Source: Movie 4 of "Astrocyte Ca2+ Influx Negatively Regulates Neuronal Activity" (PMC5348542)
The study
The authors examine calcium signals in Drosophila astrocyte-like glia and test how calcium entry into these cells affects the nervous system and behaviour. They express TrpA1, a heat-activated calcium channel, in astrocytes with the Alrm-Gal4 driver and raise the temperature.

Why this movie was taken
To test whether the central brain is needed for any behavioural effect. Heads were cut off under CO2, and the flies recovered for 1 h at room temperature before transfer to a Petri dish preheated to 33°C. Left panel: Alrm-Gal4 (driver only, control). Right panel: UAS-trpA1;Alrm-Gal4 (TrpA1 in astrocytes). Three flies are seen in each panel, with shadows on a yellow background; there is no fluorescent marker. If this is Movie 4, it starts 30 s after transfer and plays in real time. No clock or scale bar is visible.

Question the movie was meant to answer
How do posture and movement of the flies in the two panels compare over time at the raised temperature?

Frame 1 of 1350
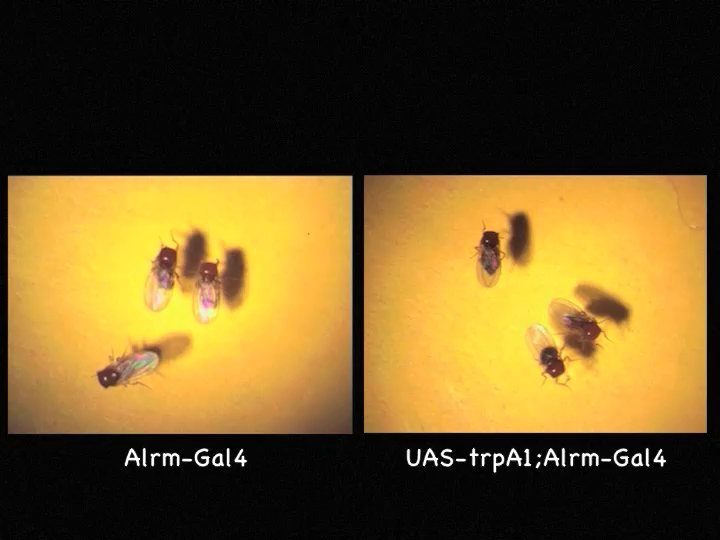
Each fly here is a body run by its ventral nerve cord alone. All six bodies end in a blunt, shiny thorax with no head or eyes, so this is the decapitation experiment (Movie 4) rather than the intact-fly one. The thoracic cord holds the leg and wing motor neurons, their premotor circuits and the sensory input from the limbs. In other work, headless flies stand for hours and groom when touched (PMC4107972), and headless insects can right themselves but walk poorly (PMC7047666), because descending commands from the brain are gone.

Astrocyte-like glia infiltrate the cord's synaptic neuropil, where they clear transmitters such as GABA and glutamate and respond to neuromodulators with calcium rises. Alrm-Gal4 drives TrpA1 in these cells, so at 33°C the channel should open and let calcium in. The driver-only flies control for heat and surgery. A difference between genotypes would mean that astrocytes outside the brain, most likely in the cord, can alter motor output.

At this moment both groups hold themselves up: all six flies appear upright, legs out to the sides and wings lying back over the abdomen. Their limbs still prop the body in both genotypes, though one frame cannot tell active muscle tone from passive support. The experimental flies show no obvious collapse, although filming began about 30 s after transfer, so the channels may already be open. One frame cannot reveal movement.

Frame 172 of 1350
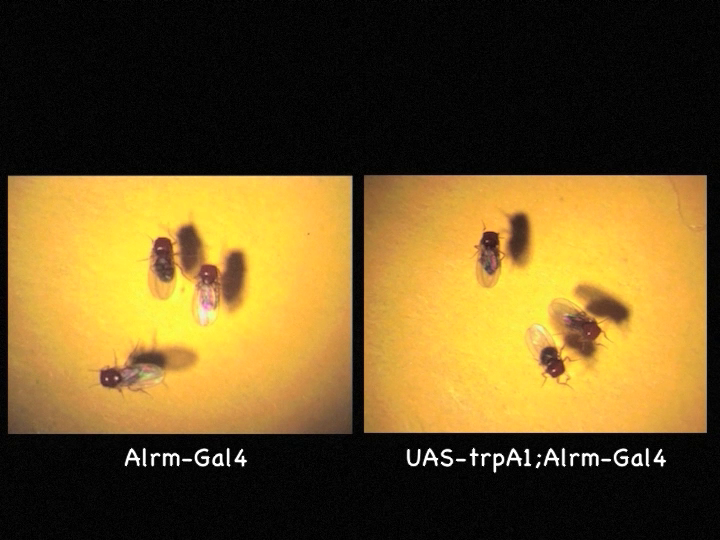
In the driver-only flies, the isolated ventral cord is still producing frequent small movements. The two outer control bodies swivel and re-place their legs while staying roughly where they were: the one lying apart from the others turns its long axis fairly quickly and then settles, and one of the pair straightens early, then keeps changing its stance. The third holds its body still but flicks its forelegs out and back again and again. This fits leg circuits working without descending drive from the brain, with heat or leg sensory input as a possible trigger.

Over the same interval the three TrpA1 flies keep their stances, with no stepping or turning, but they are not fully silent. The lower fly of the close pair flicks a foreleg out and back several times in roughly the first hundred frames, once crossing it over the other foreleg, and then stops. Its prothoracic circuit therefore still works, while the other two barely stir. If the channel is open, astrocyte calcium may be damping cord output, perhaps by letting inhibitory GABA linger or through adenosine receptors, which mediate many effects of astrocyte signalling in other Drosophila work (PMC7721441). Headless flies often rest, however, so reduced movement is only suggestive. The two still bodies could be rigid, slack or simply propped on their legs.

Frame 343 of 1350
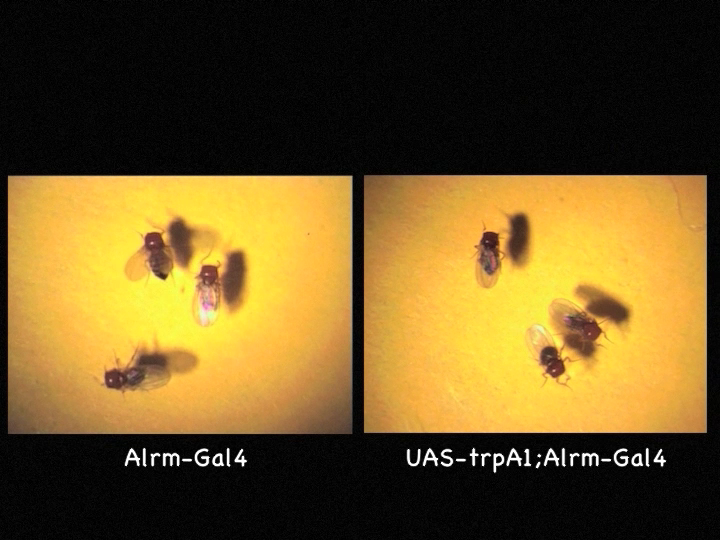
In the driver-only flies, the isolated cord now drives wings as well as legs. Late in the interval, within three frames, the upper control of the pair swings its folded wings off the abdomen: one is clearly spread sideways, and the shadow suggests the other is also out. Before this it had swivelled in small steps and shifted its legs. Wing motor neurons in the thoracic cord can therefore still move the wing hinge, perhaps as part of grooming or a reflex, though I see no leg stroking the wing. Its neighbour holds its body still but repeatedly re-poses its forelegs, and the separate fly makes small leg and body adjustments.

The TrpA1 flies keep their bodies and wings fixed throughout. The lower one of the close pair stays motionless for most of the interval, then flicks the same foreleg out and back again in its last quarter. Movement in this group is thus sparse and confined to one leg of one fly, against almost continuous foreleg movement in one control. That strengthens the case that astrocyte calcium lowers cord motor output without needing the brain, but the effect is incomplete. In the two flies that do not move, rigid contraction and flaccid silence remain indistinguishable here.

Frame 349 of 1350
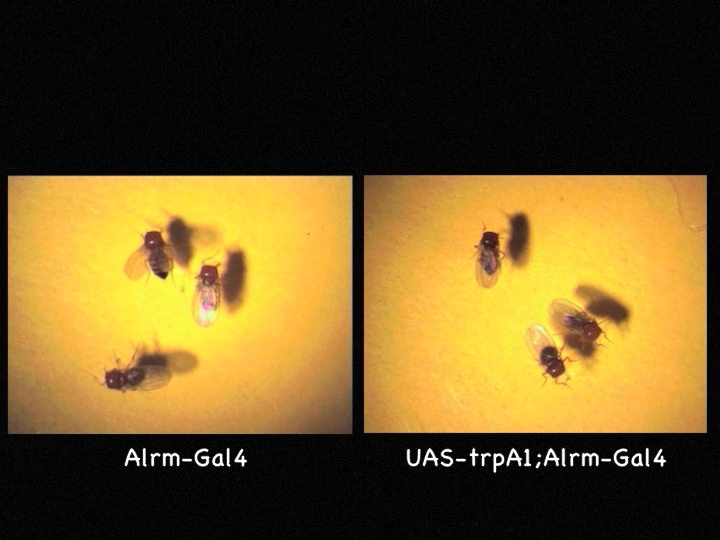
In the driver-only flies, the ventral cord is sustaining one motor state while making quick leg movements within it. The wing-spreading control keeps its wing out to the side rather than flicking it back, so the hinge is being held open, by steady activity in the wing steering muscles or passively by the hinge's own mechanics. Meanwhile the foreleg that reached across the front of its thorax draws in close, and the body barely shifts. Its neighbour's foreleg straightens and then bends back within a few frames, while thorax and wings stay put. Such a brief out-and-back swing suggests prothoracic leg circuits acting locally, perhaps as a fragment of grooming. The separate control tilts slightly, uncovering more of its abdomen.

Among the TrpA1 flies only the lower one of the close pair moves: its foreleg makes one small flick and returns. So short an interval adds little to the case for suppression, and does not show whether the muscles of the other two are slack or rigid.

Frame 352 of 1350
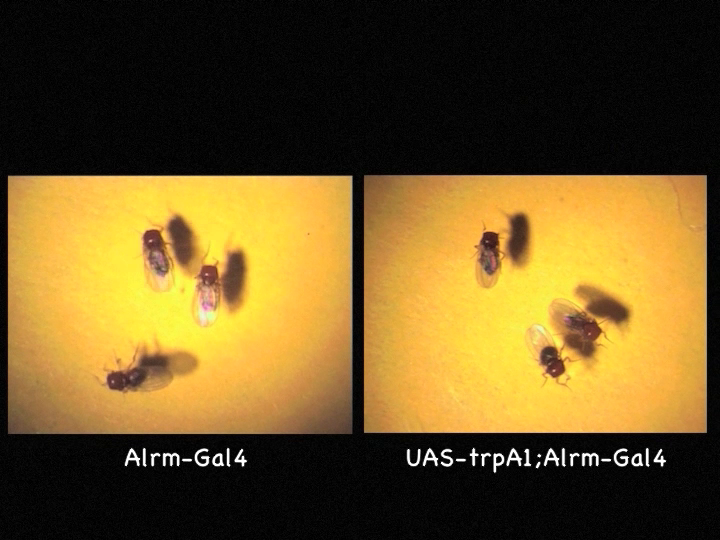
The isolated ventral cord of the wing-spreading control ends that posture by folding both wings together. Within three frames the spread wing closes over the abdomen and the far wing's shadow pulls in beside the body's, while the thorax tilts slightly. In flies generally, wing flexion depends on small steering muscles acting on the third axillary sclerite, so motor neurons to these muscles probably fired on both sides, although elastic recoil of the hinge may have helped. The spread posture was therefore transient and fully reversible, which makes a stuck or damaged hinge unlikely.

The neighbouring control straightens its bent foreleg again, and the separate control shifts a foreleg slightly. Local leg circuits can thus act while the bodies stay put.

The TrpA1 flies show no leg or wing movement over these three frames. The contrast now includes a fast, bilateral wing action in a control, but so short a stillness cannot show whether astrocyte calcium blocks such actions or these flies simply did not attempt one.

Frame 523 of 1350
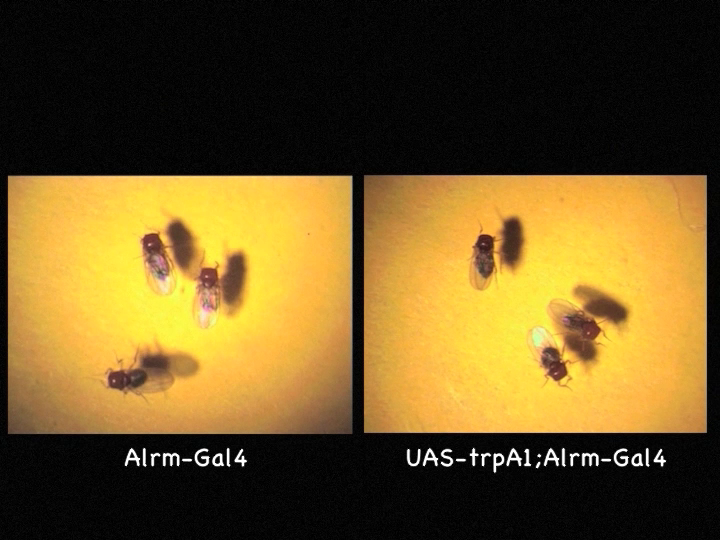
The TrpA1 flies now shift their bodies as well as a leg, so they are not locked in place. Over the last two-thirds of the interval, the one standing apart moves sideways and back by roughly a tenth of its body length in a series of small steps, the largest near the end, and a hind leg comes into view beside its wings. The lower fly of the close pair works its forelegs, then leans slightly, changing the view of its abdomen and wings, while its neighbour's thorax stays in place, which argues against plate or camera drift. Small jerks accompanied by leg movement favour weak, intermittent motor output from the cord over a purely passive sag, although falling muscle tone could add to the lean. Outright rigid locking now seems unlikely for those two, and suppression looks partial or still developing.

In the controls, the isolated cord keeps adjusting legs around largely fixed bodies. The separate fly repeatedly extends and folds its forelegs, the nearer of the pair goes on flicking its own, and the former wing-spreader angles its body slightly with its wings still folded. The groups therefore differ less sharply here than before.

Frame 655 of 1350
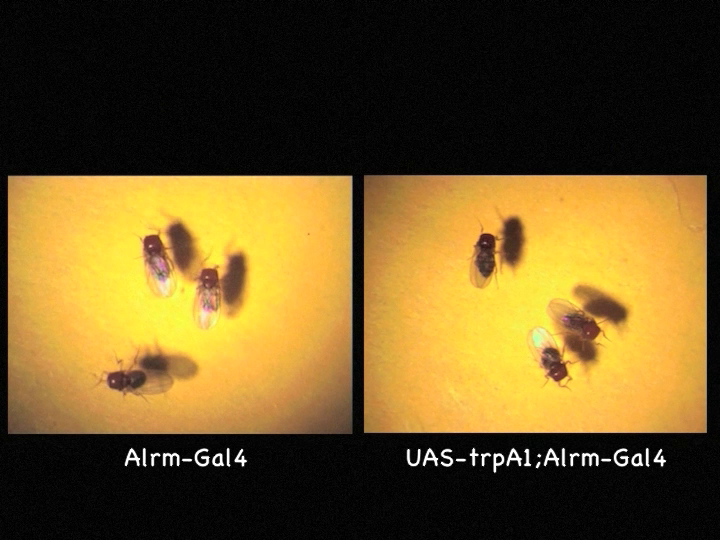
In the driver-only flies, the isolated cord goes on moving legs without moving the body. The separate control first folds its forelegs against the thorax and flicks one out and in several times. From about halfway it reaches both forward, and their tips meet and part repeatedly, which resembles a bout of front-leg rubbing. That would need alternating output from the prothoracic segment, and headless flies are known to groom (PMC4107972), although I cannot resolve each stroke. The nearer of the pair keeps flicking its forelegs while its thorax and wings stay put, and the former wing-spreader shifts only slightly.

The TrpA1 flies return to near-stillness. The fly standing apart changes the view of its abdomen a little, and the close pair keep their stances. The foreleg flicks of the lower fly have almost stopped. Their earlier shifts have therefore not grown into stepping or collapse, and the fly that moved most is quieter than at the start. Strengthening but incomplete suppression of cord output by astrocyte calcium fits, but with no touch to test a reflex, paralysis and mere rest remain hard to separate.

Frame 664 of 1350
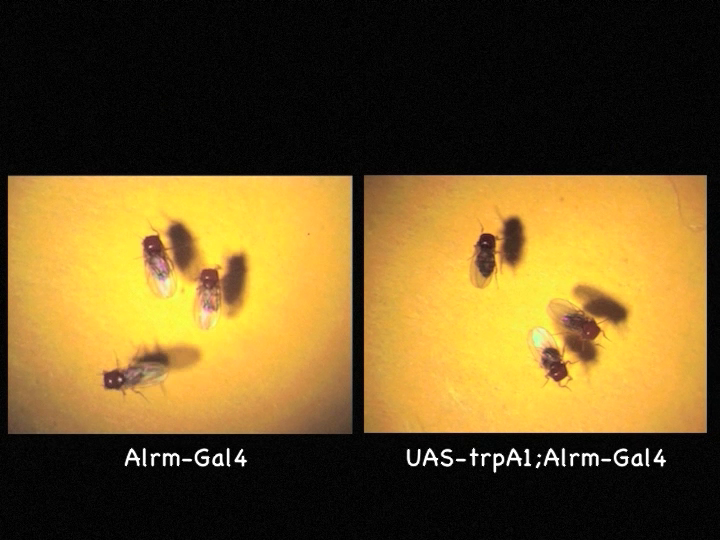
In the driver-only flies, the isolated cord now moves legs, wings and trunk together. The separate control swings its wings across its abdomen, returns them to expose the abdomen, then swings them across again, all within nine frames. The thorax tilts, the far-side legs disappear and reappear, and the extended forelegs draw in each time the wings cover the abdomen. The linked changes suggest the whole body is rocking over its legs, probably through leg motor neurons in several thoracic segments. Active wing or abdominal movement could contribute, perhaps as part of grooming, but I see no clear leg stroke along the wing.

The nearer of the paired controls also bends and straightens a foreleg with its body still.

The TrpA1 flies show no comparable movement. The contrast now includes coordinated trunk movement, consistent with astrocyte calcium suppressing thoracic circuits, though two excursions in one control do not establish a rhythm.

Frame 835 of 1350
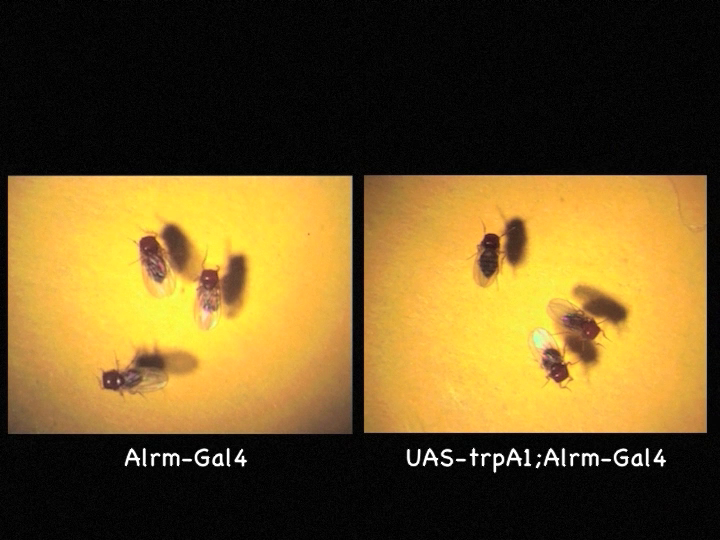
In the driver-only flies, the isolated cord goes back from whole-body rocking to mainly local leg control. The separate control uncovers its abdomen again and holds that trunk posture, while its forelegs reach forward, partly draw in and change shape, so the earlier swings look like a short bout. The nearer of the pair repeatedly bends and straightens its forelegs over a fixed thorax and ends with one extended, so its prothoracic circuits are still active. The former wing-spreader makes a few quick, small shifts in mid-interval and then holds the new lean, exposing more of its abdomen.

The TrpA1 fly standing apart also leans and shifts slightly, bringing its abdominal bands into view, and a leg beside its thorax seems to move. Its shadow moves too while the close pair stay still, so the body really moved. It may be weak residual motor output or passive yielding of the legs. The lower fly of the close pair no longer flicks its forelegs at all. The clearest group difference is therefore foreleg movement, persistent in two controls and absent in that fly, which fits strong and deepening, though not complete, suppression by astrocyte calcium.

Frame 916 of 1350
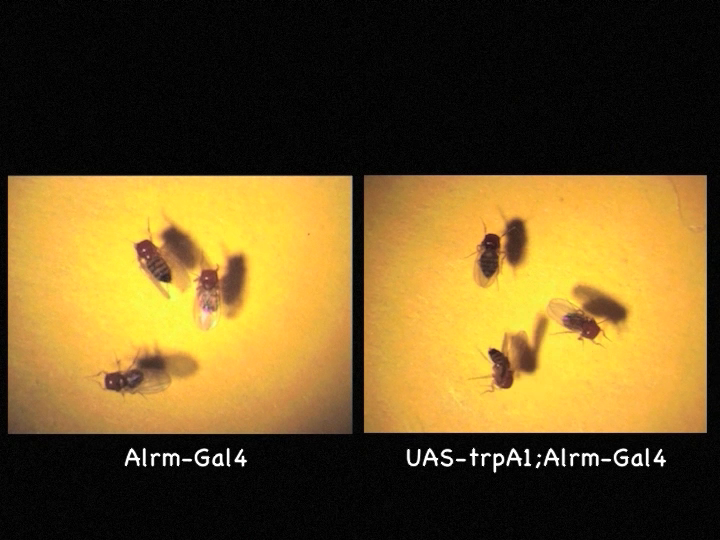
One TrpA1 cord, in the lower fly of the close pair, abruptly escapes its stillness. After holding its stance for nearly the whole interval, this fly is flung sideways by about half a body length within three frames. It ends tilted onto its side, with its abdomen uncovered, wings swung aside and legs splayed. Such speed favours a burst in leg and wing motor neurons over slow yielding, although a loss of balance could contribute. No probe is visible and its neighbour stays put, so a general jolt is unlikely. The cord may have escaped suppression briefly, or astrocyte calcium may have disturbed it into a convulsive discharge. Either way, simple, steady suppression does not explain it: this fly's muscles and motor pathways can still work.

The other two TrpA1 flies remain nearly still. Among the controls, the former wing-spreader starts its most vigorous bout so far: it turns its wings edge-on and aside, recovers them, and turns them aside again, with a hind leg stretched beside the wing. This resembles the hind-leg wing grooming of headless flies (PMC4107972), and the fly stays upright throughout. The separate fly extends its foreleg again.

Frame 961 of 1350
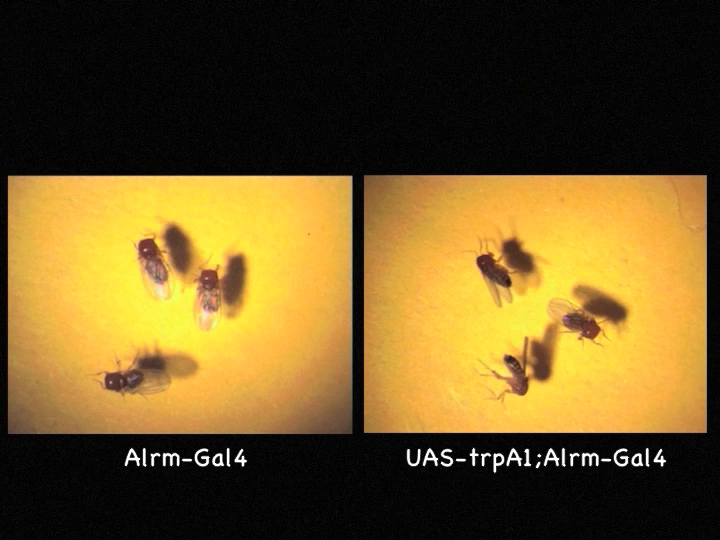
A second TrpA1 cord now breaks its stillness, so the first fly's tumble is less likely to be an isolated accident. The fly standing apart makes only small leg movements and briefly parts its wings, then within three frames turns, tilts and swings its wings clear of its abdomen, probably through a burst in leg and wing motor neurons.

The tumbled fly keeps struggling: its abdomen swings out and back, its wings change angle, and its legs flex and extend on one side. It ends on its side, legs off the plate and a wing edge-on, not yet upright. Insects without head ganglia can normally right themselves (PMC7047666), so interlimb coordination may be failing while muscles still work. Bursts breaking through suppression or seizure-like discharge could both explain this; simple paralysis fits poorly. The third TrpA1 fly stays still, arguing against a shared jolt.

Among controls, the former wing-spreader keeps turning its wings edge-on, splaying and drawing them in, with a hind leg moving alongside, and only at the end folds them over its abdomen. This is probably wing grooming, and it never falls, so vigorous movement alone does not topple a headless fly. The separate control is almost motionless.

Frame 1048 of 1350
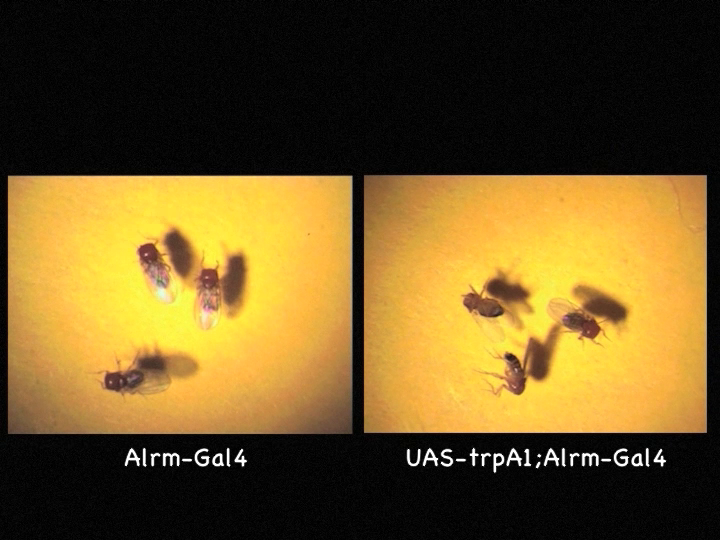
The second TrpA1 cord's outburst ends in a fall, so both active TrpA1 flies have now lost upright posture. Within six frames the fly that had been standing apart is thrown about two-thirds of a body length toward its tumbled companion and lands turned over, its paler underside partly facing up, legs to one side and wings splayed to the other. So fast a displacement suggests a strong discharge of leg or wing motor neurons. It then stays down, its legs shifting little while its wings slowly swing back toward the abdomen.

The tumbled fly also remains on its side, flexing and extending its legs and bending its abdomen without righting. Motor output therefore persists, but the coordination needed to regain footing appears lost, as if astrocyte calcium disrupts thoracic circuits rather than simply silencing them. The third TrpA1 fly stays still.

The former wing-spreader among the controls throws its wings wide again and then opens and closes them several times before folding them, always upright, so heat and surgery leave both posture and wing control intact. The nearer of the pair goes on moving its forelegs, but the separate control hardly moves, so stillness alone does not mark the TrpA1 flies; loss of footing does.

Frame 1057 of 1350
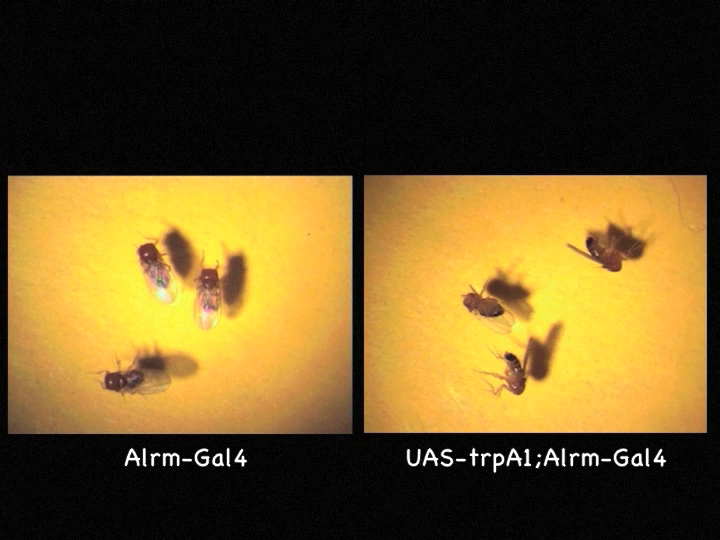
The last still TrpA1 fly's cord now discharges too, so all three experimental flies have lost their footing while every control stays upright and nearly motionless. Within three frames this fly is flung about a body length from its stance and turned over, exposing its pale ventral abdomen. It pauses there with one leg extended, then moves again and rolls onto its side, abdomen curled toward its legs and wings edge-on.

A launch this fast suggests a synchronous burst in leg extensor or wing motor neurons, possibly including the mid-leg jump muscle. In intact flies, descending giant fibres from the brain trigger that muscle; without a head, the drive probably arises within the cord. The fly's long stillness was therefore not fixed paralysis. Quiescence followed by an abrupt, uncoordinated outburst at a different time in each fly fits astrocyte calcium destabilising thoracic circuits, perhaps through altered transmitter clearance, better than steady suppression alone.

The two fallen companions show only slight changes, such as a wing shifting, and do not right themselves.

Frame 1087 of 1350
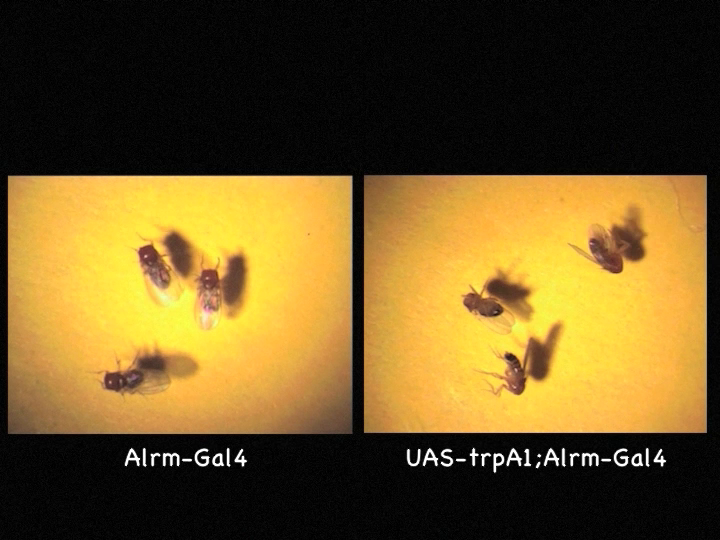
The cord of the most recently flung TrpA1 fly keeps discharging after its launch, and the struggle never becomes righting. Its thorax stays almost in place while the trunk rolls back and forth and the wings swing broadside, edge-on and broadside again. They then splay to expose the abdomen, partly close and splay once more, as the abdomen uncurls and the legs bend. Wing-hinge, leg and abdominal motor neurons are probably firing in repeated bursts, though some wing swing may simply follow the rolling body. Repeated reversals without recovered footing fit unstable, poorly coordinated thoracic circuits, like a seizure. A failed righting attempt by a partly working cord would look similar.

The two other TrpA1 flies lie almost still, with only a slight change in one abdomen, so each cord is apparently at its own stage of activity or quiet. The former wing-spreader among the controls shifts its wings aside late in the interval but stays upright, like the other two, so heated, headless bodies can still hold posture while moving.

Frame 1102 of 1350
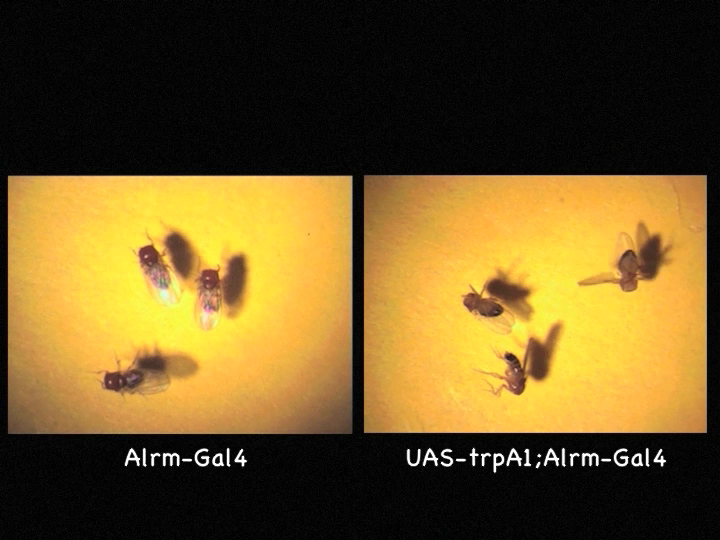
The cord of the last-flung TrpA1 fly is still discharging, and its output now looks repetitive. From lying on its side the fly rolls within three frames onto its back, pale underside up, and splays its wings, one at right angles to the body. Soon after, both wings smear while the body stays easier to make out, so the wings are moving faster than the trunk. The fly then rolls onto its side with its legs in the air, and three frames later returns almost exactly to the earlier posture on its back. The wing blur suggests strokes or a buzz, probably from flight power muscles as well as the small steering muscles, though the two blurred views are essentially one repeated exposure, so only a single instant of it is recorded.

Returning to the same overturned pose without regaining its footing fits repeated seizure-like bursts, but futile righting attempts remain possible. The two fallen companions stay still, so the bursts are not synchronised between flies. The controls stay upright with only small movements, so heat and surgery alone do not reproduce this outburst.

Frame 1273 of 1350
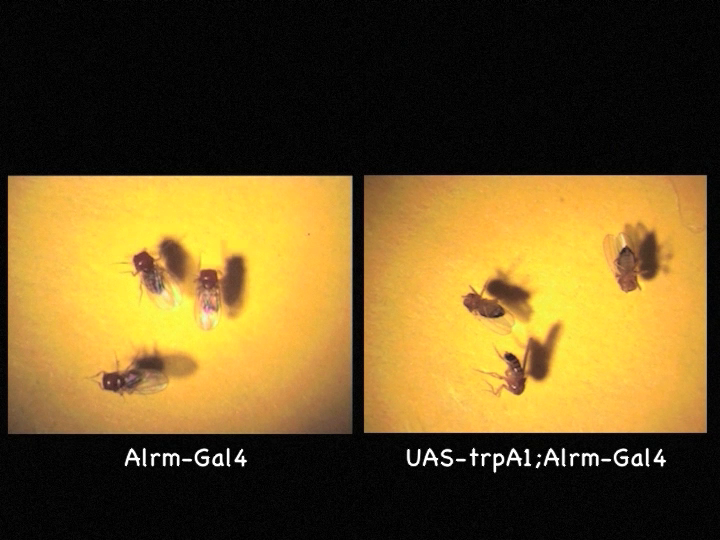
The outburst in the last-flung TrpA1 fly gives way to quiet with the fly on its back, so all three experimental cords are now nearly silent and none has regained its footing. The fly first holds its wing at right angles to the body while its legs bend and extend in the air. It then kicks a leg outward and moves its wings again, leaving smeared, doubled outlines. Soon afterwards it draws the splayed wing back alongside the abdomen, and for the remaining half or more of the interval it barely changes, its wings parted and its legs folded across its pale underside. Its two companions stay down without visible struggle.

Stillness, outburst and stillness again resemble a seizure followed by depressed excitability. Spent transmitter, muscle fatigue or renewed suppression by astrocyte calcium could also end the burst, and the movie cannot separate these.

The controls remain upright and still move their limbs. The former wing-spreader brings its legs out on one side late on, then turns and leans without falling, while its neighbour re-poses a foreleg and the separate fly, almost motionless at first, begins to move its forelegs again. Heat and decapitation therefore still leave the cord able to combine leg movement with support.

